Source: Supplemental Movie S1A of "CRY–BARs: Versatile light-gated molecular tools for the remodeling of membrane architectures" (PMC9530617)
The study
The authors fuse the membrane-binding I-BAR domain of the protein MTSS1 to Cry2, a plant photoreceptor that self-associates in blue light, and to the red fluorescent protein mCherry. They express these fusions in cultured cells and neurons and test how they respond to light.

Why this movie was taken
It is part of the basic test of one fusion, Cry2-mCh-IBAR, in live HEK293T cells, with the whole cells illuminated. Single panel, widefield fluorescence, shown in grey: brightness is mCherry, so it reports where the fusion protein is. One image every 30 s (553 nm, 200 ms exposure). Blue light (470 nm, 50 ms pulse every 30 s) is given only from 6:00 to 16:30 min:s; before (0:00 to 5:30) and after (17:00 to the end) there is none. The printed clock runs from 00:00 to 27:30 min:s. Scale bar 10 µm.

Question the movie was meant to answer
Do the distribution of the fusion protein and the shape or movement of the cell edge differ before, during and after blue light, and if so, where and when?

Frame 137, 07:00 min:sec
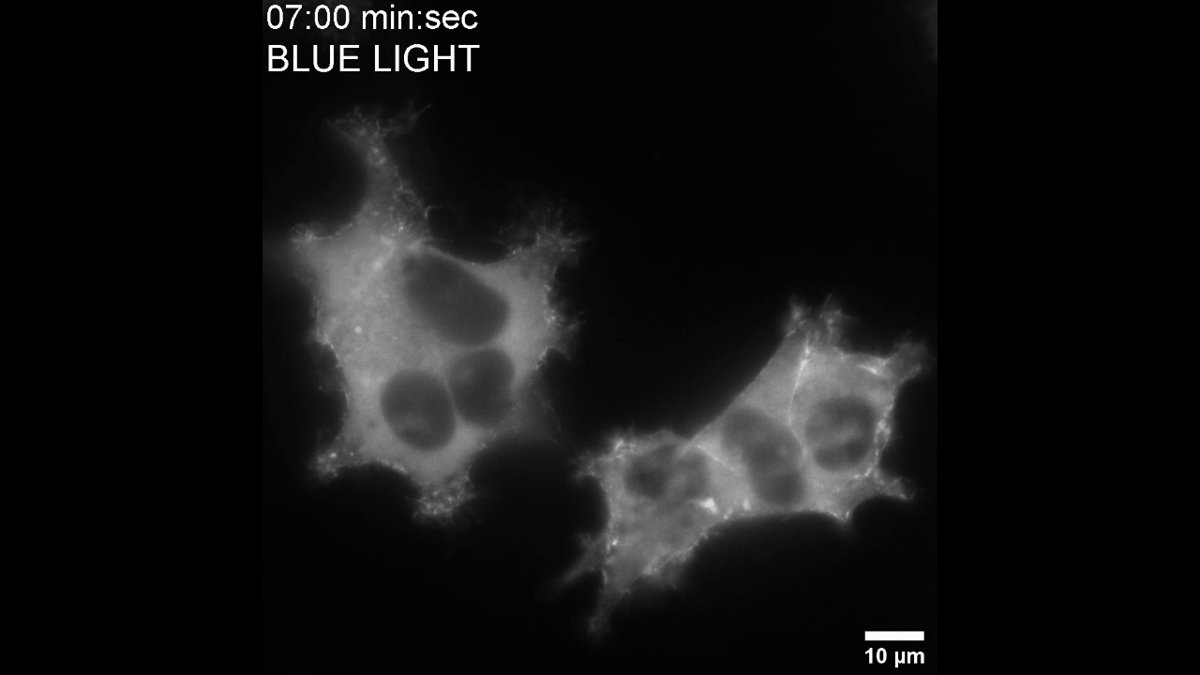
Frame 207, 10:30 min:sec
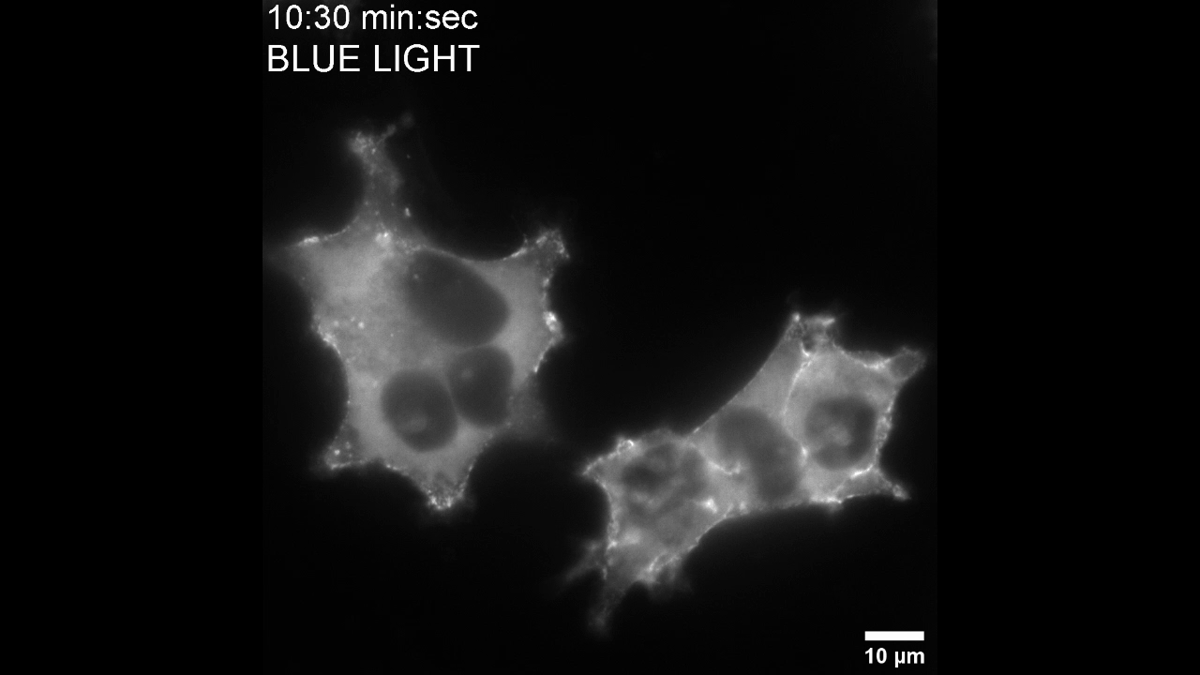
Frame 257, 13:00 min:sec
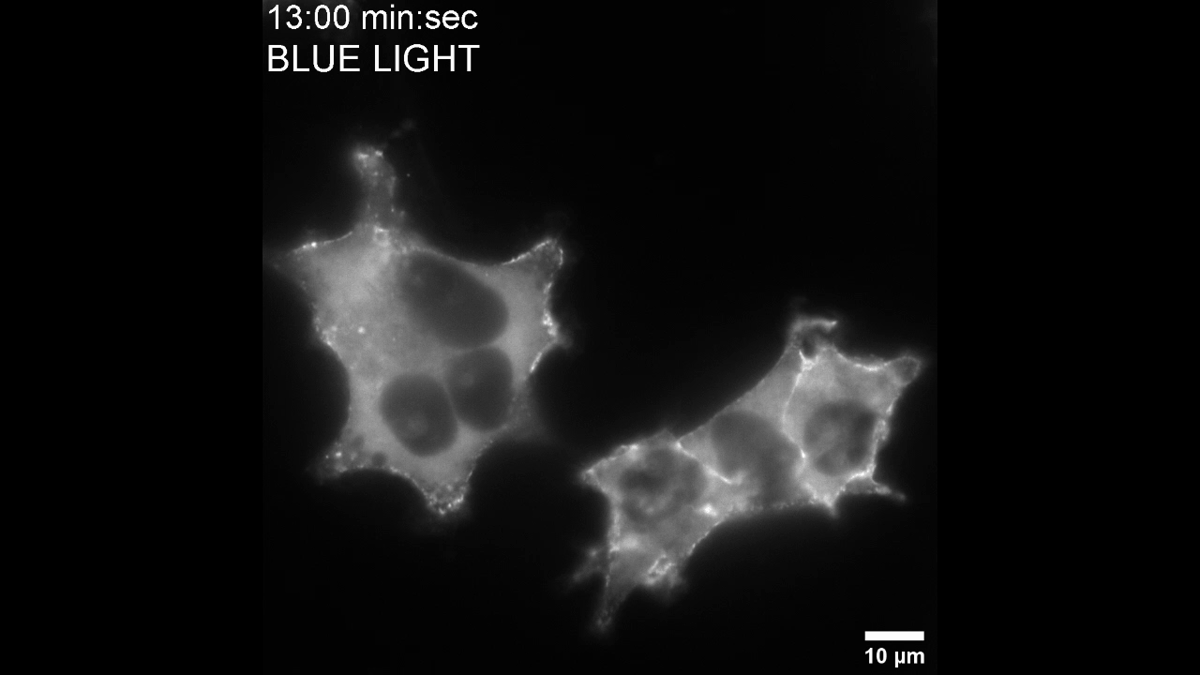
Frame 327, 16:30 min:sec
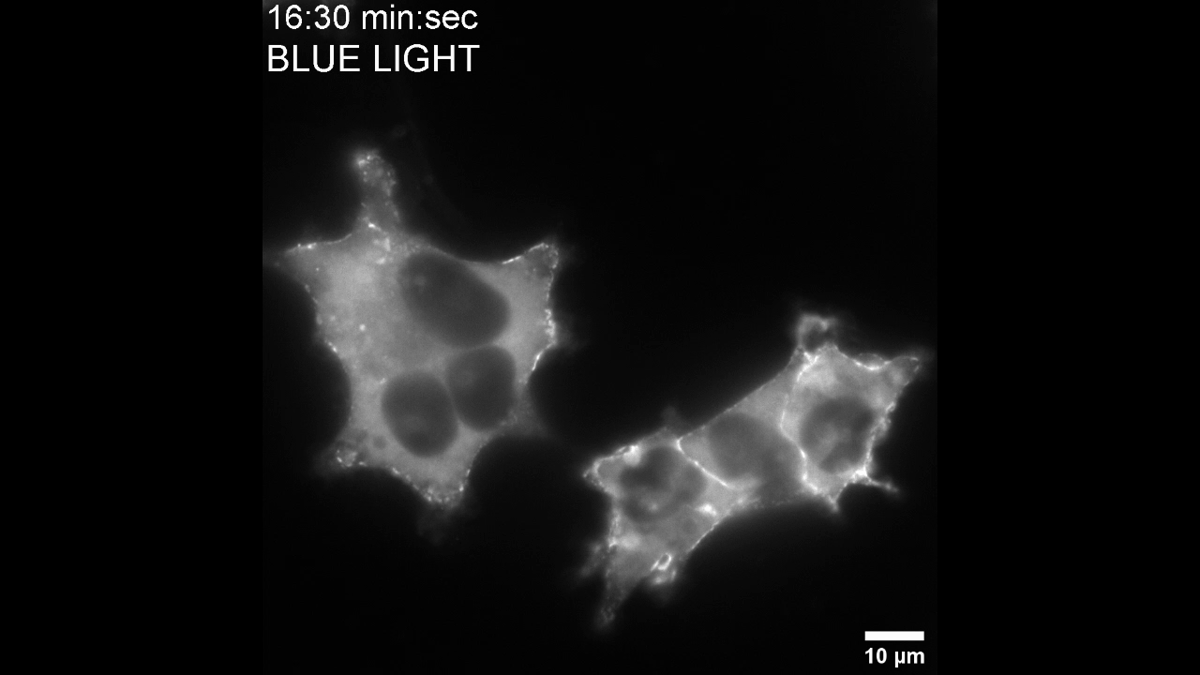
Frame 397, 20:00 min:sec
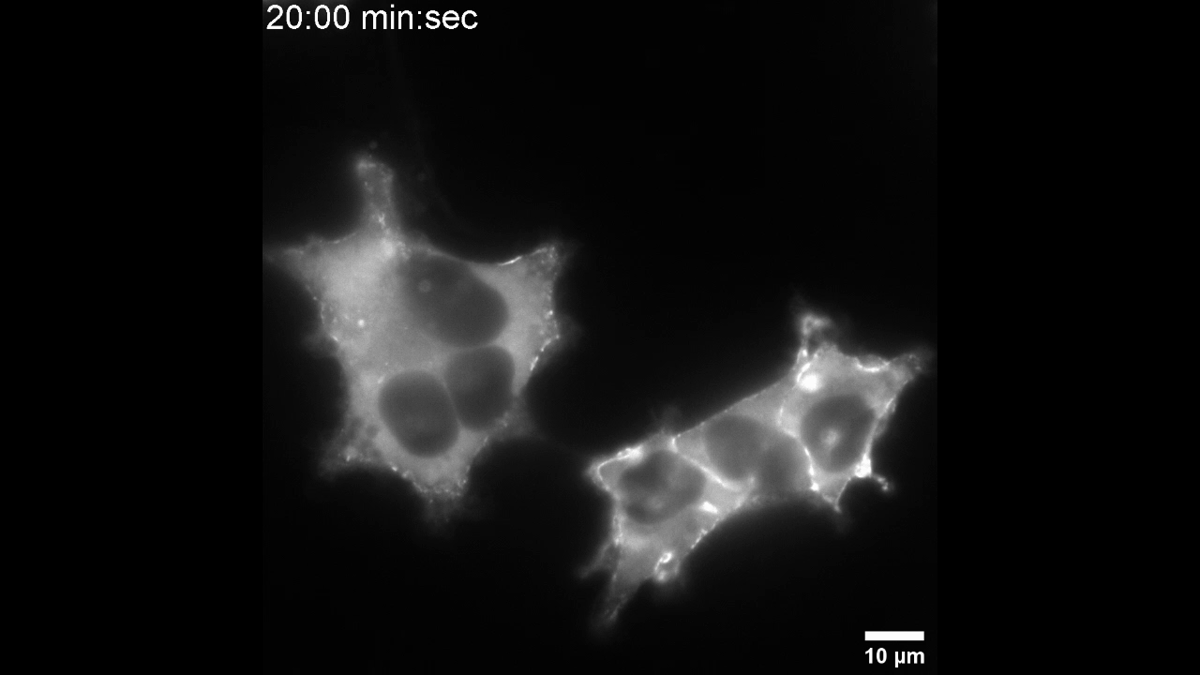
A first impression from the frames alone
Protrusions return as fusion-poor veils, not as the fusion-positive bristles seen before light. Frames: before light most corners carry many fine, clearly labelled spikes, with occasional fans. After light the edges mostly carry faint cloudy veils with few hair-like processes, and dense bristles have not returned 11 min after the last pulse, even on the left-hand mass where the beads have largely faded. Knowledge: I-BAR domains favour filopodia-like outward tubes, while sheets depend more on branched actin. Inference: light may leave a memory, for example a shift from bundled to branched protrusion or a lasting loss of I-BAR or partners from edges. Slow recovery is the simpler option.

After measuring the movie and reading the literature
Fine cell-edge spikes return slowly after light
After blue light clumps a light-sensitive membrane-bending protein, fine bright spikes at the cell edge are slow to return in two of four filmed fields, while faint sheets are already present during the light; whether this is only slow recovery, a focus effect or a lasting change is not settled.

The tests that would settle the cause are missing: these files hold no dark-only series of this fusion, no second light cycle, no z-stack, and no actin marker in the movie concerned. What follows is what can be seen.

Before light, both HEK293T groups carry dense, bright spikes, some standing on thin fans. Blue light removes them in 2 of 2 groups and 5 of 5 corners measured. In the left mass, ridge length per µm of edge falls from 0.55-0.96 to 0.05-0.10 and reaches only 0.16-0.27 eleven minutes after the last pulse; the right group does not recover. By corner the return is uneven: 3 of 5 stay below their whole pre-light range, one overlaps it and one is back. Late protrusions are dimmer in 3 of 5 corners, without bleaching. A sheet restored without its spikes is shown by number in only 1 of 5 corners; elsewhere 'veil' is a judgement by eye, and veil folds can score as ridges.

The 'after light' framing is not right. Sheets exist before light, and veils already push out during light in both corners viewed for this.

Across movies, sheet-before-spike order is seen by eye in 2 of 4 fields with a dark phase. In S2, veils precede labelled spikes, which appear 9-15 min after light, though a jump in sharpness near 25 min makes that timing partly refocus. S4 has dense bristles late in the dark and no veil stage; its ridge count rose rather than fell in light, so it is not a counted recovery. S1B is unclear. S2 still has ragged tufts at 30 min, as does the paper's Fig. 4A, which speaks against complete recovery there.

In S5, one field, actin-GFP spikes become cloudy, fusion-poor protrusions within minutes of light. I infer that the veils are this state carried over; branched actin is untested.

Focus is the main rival. Nuclear edges sharpen in light and the paper reports thicker cells. Sharpness had nearly returned by 27 min with spikes still few, but it was raised before that and does not measure the basal plane.

The paper already reports reversibility by area, and actin regions distinct from the fusion in light. Figs 5 and 7 show this fusion but were read by legend only, as the call limit was reached. Left as new is a small, focus-confounded detail: slow, uneven return of spikes relative to sheets. Slow recovery is favoured at about 60%; lasting change, about 15%, is not excluded.

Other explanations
Focus or cell-thickness change as main cause, about 20%. For: nuclear edges sharpen in light and are still sharper at 20-24 min; paper reports thickening from about 13 to 23 µm (Fig. 8, n = 6); S2 refocus near 25 min; S4 early defocus. Against: sharpness is near its early value at 27 min in 2 of 2 windows with spikes still few; confocal S5 shows a real spike-to-cloud change.
Lasting memory or bundled-to-branched shift, about 15%. For: right group and stalk do not recover in 11 min; S2 keeps tufts at 30 min (1 field). Against: S4 is bristled late; sheets pre-exist and appear in light; bright accumulations persist in the right group, so the light state itself has not ended there.
Spontaneous drift or imaging light, about 5%: not testable here without a dark-only movie. Against: the S1A index is stable for 6 min, then falls within about 2 min of light. The WH2 panel in S4 shows no trend (118-278 px), but it is another construct and only weak support.
Bleaching of the cytosol: excluded in S1A.

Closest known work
Nearest: PMC9530617 (source, opened), same construct: spike retraction, actin regions apart from the fusion in light, and recovery of area. Left as new: only the order and unevenness of spike against sheet return, in 2 of 4 fields.
PMC9998662 (passages opened): loss of EVL, a partner of MIM/MTSS1, leaves small Arp2/3-dependent lamellipodia-like protrusions in place of filopodia; light sequestration of MIM reduced lamellipodia dynamics in glia. Same: sheets left when a filopodial factor is lost. Differs: full-length proteins, other tool, neurons/glia.
PMC12839969 (passages opened): fly MIM promotes Arp2/3; depletion gives more, longer protrusions, the opposite sign to 'less I-BAR, more sheets'.
PMC2682576 (passages opened): I-BAR-induced filopodia mostly contain actin; no light or clustering.
PMC5482817 (passages opened): CRY2clust clusters reverse after light; no membrane effect.
PMC6385187, PMC3111439 (abstracts only): I-BAR protrusions; MIM-null fibroblasts.

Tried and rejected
Bleaching as cause of dim veils: cytosol does not fall. Static dot as substrate focus control: the peak search hit the window edge, unusable. First S2 band: poor mask, redone, but the jump near 25 min looks like refocus, so S2 is judged by eye. S4 whole-panel ridge count: rises in light, so it cannot score loss and return; used by eye only. I withdraw my earlier statement that S4 recovers 'more than fully'. S3: no clear spike-versus-sheet readout. S1B: saturated at the display used and short dark phase.

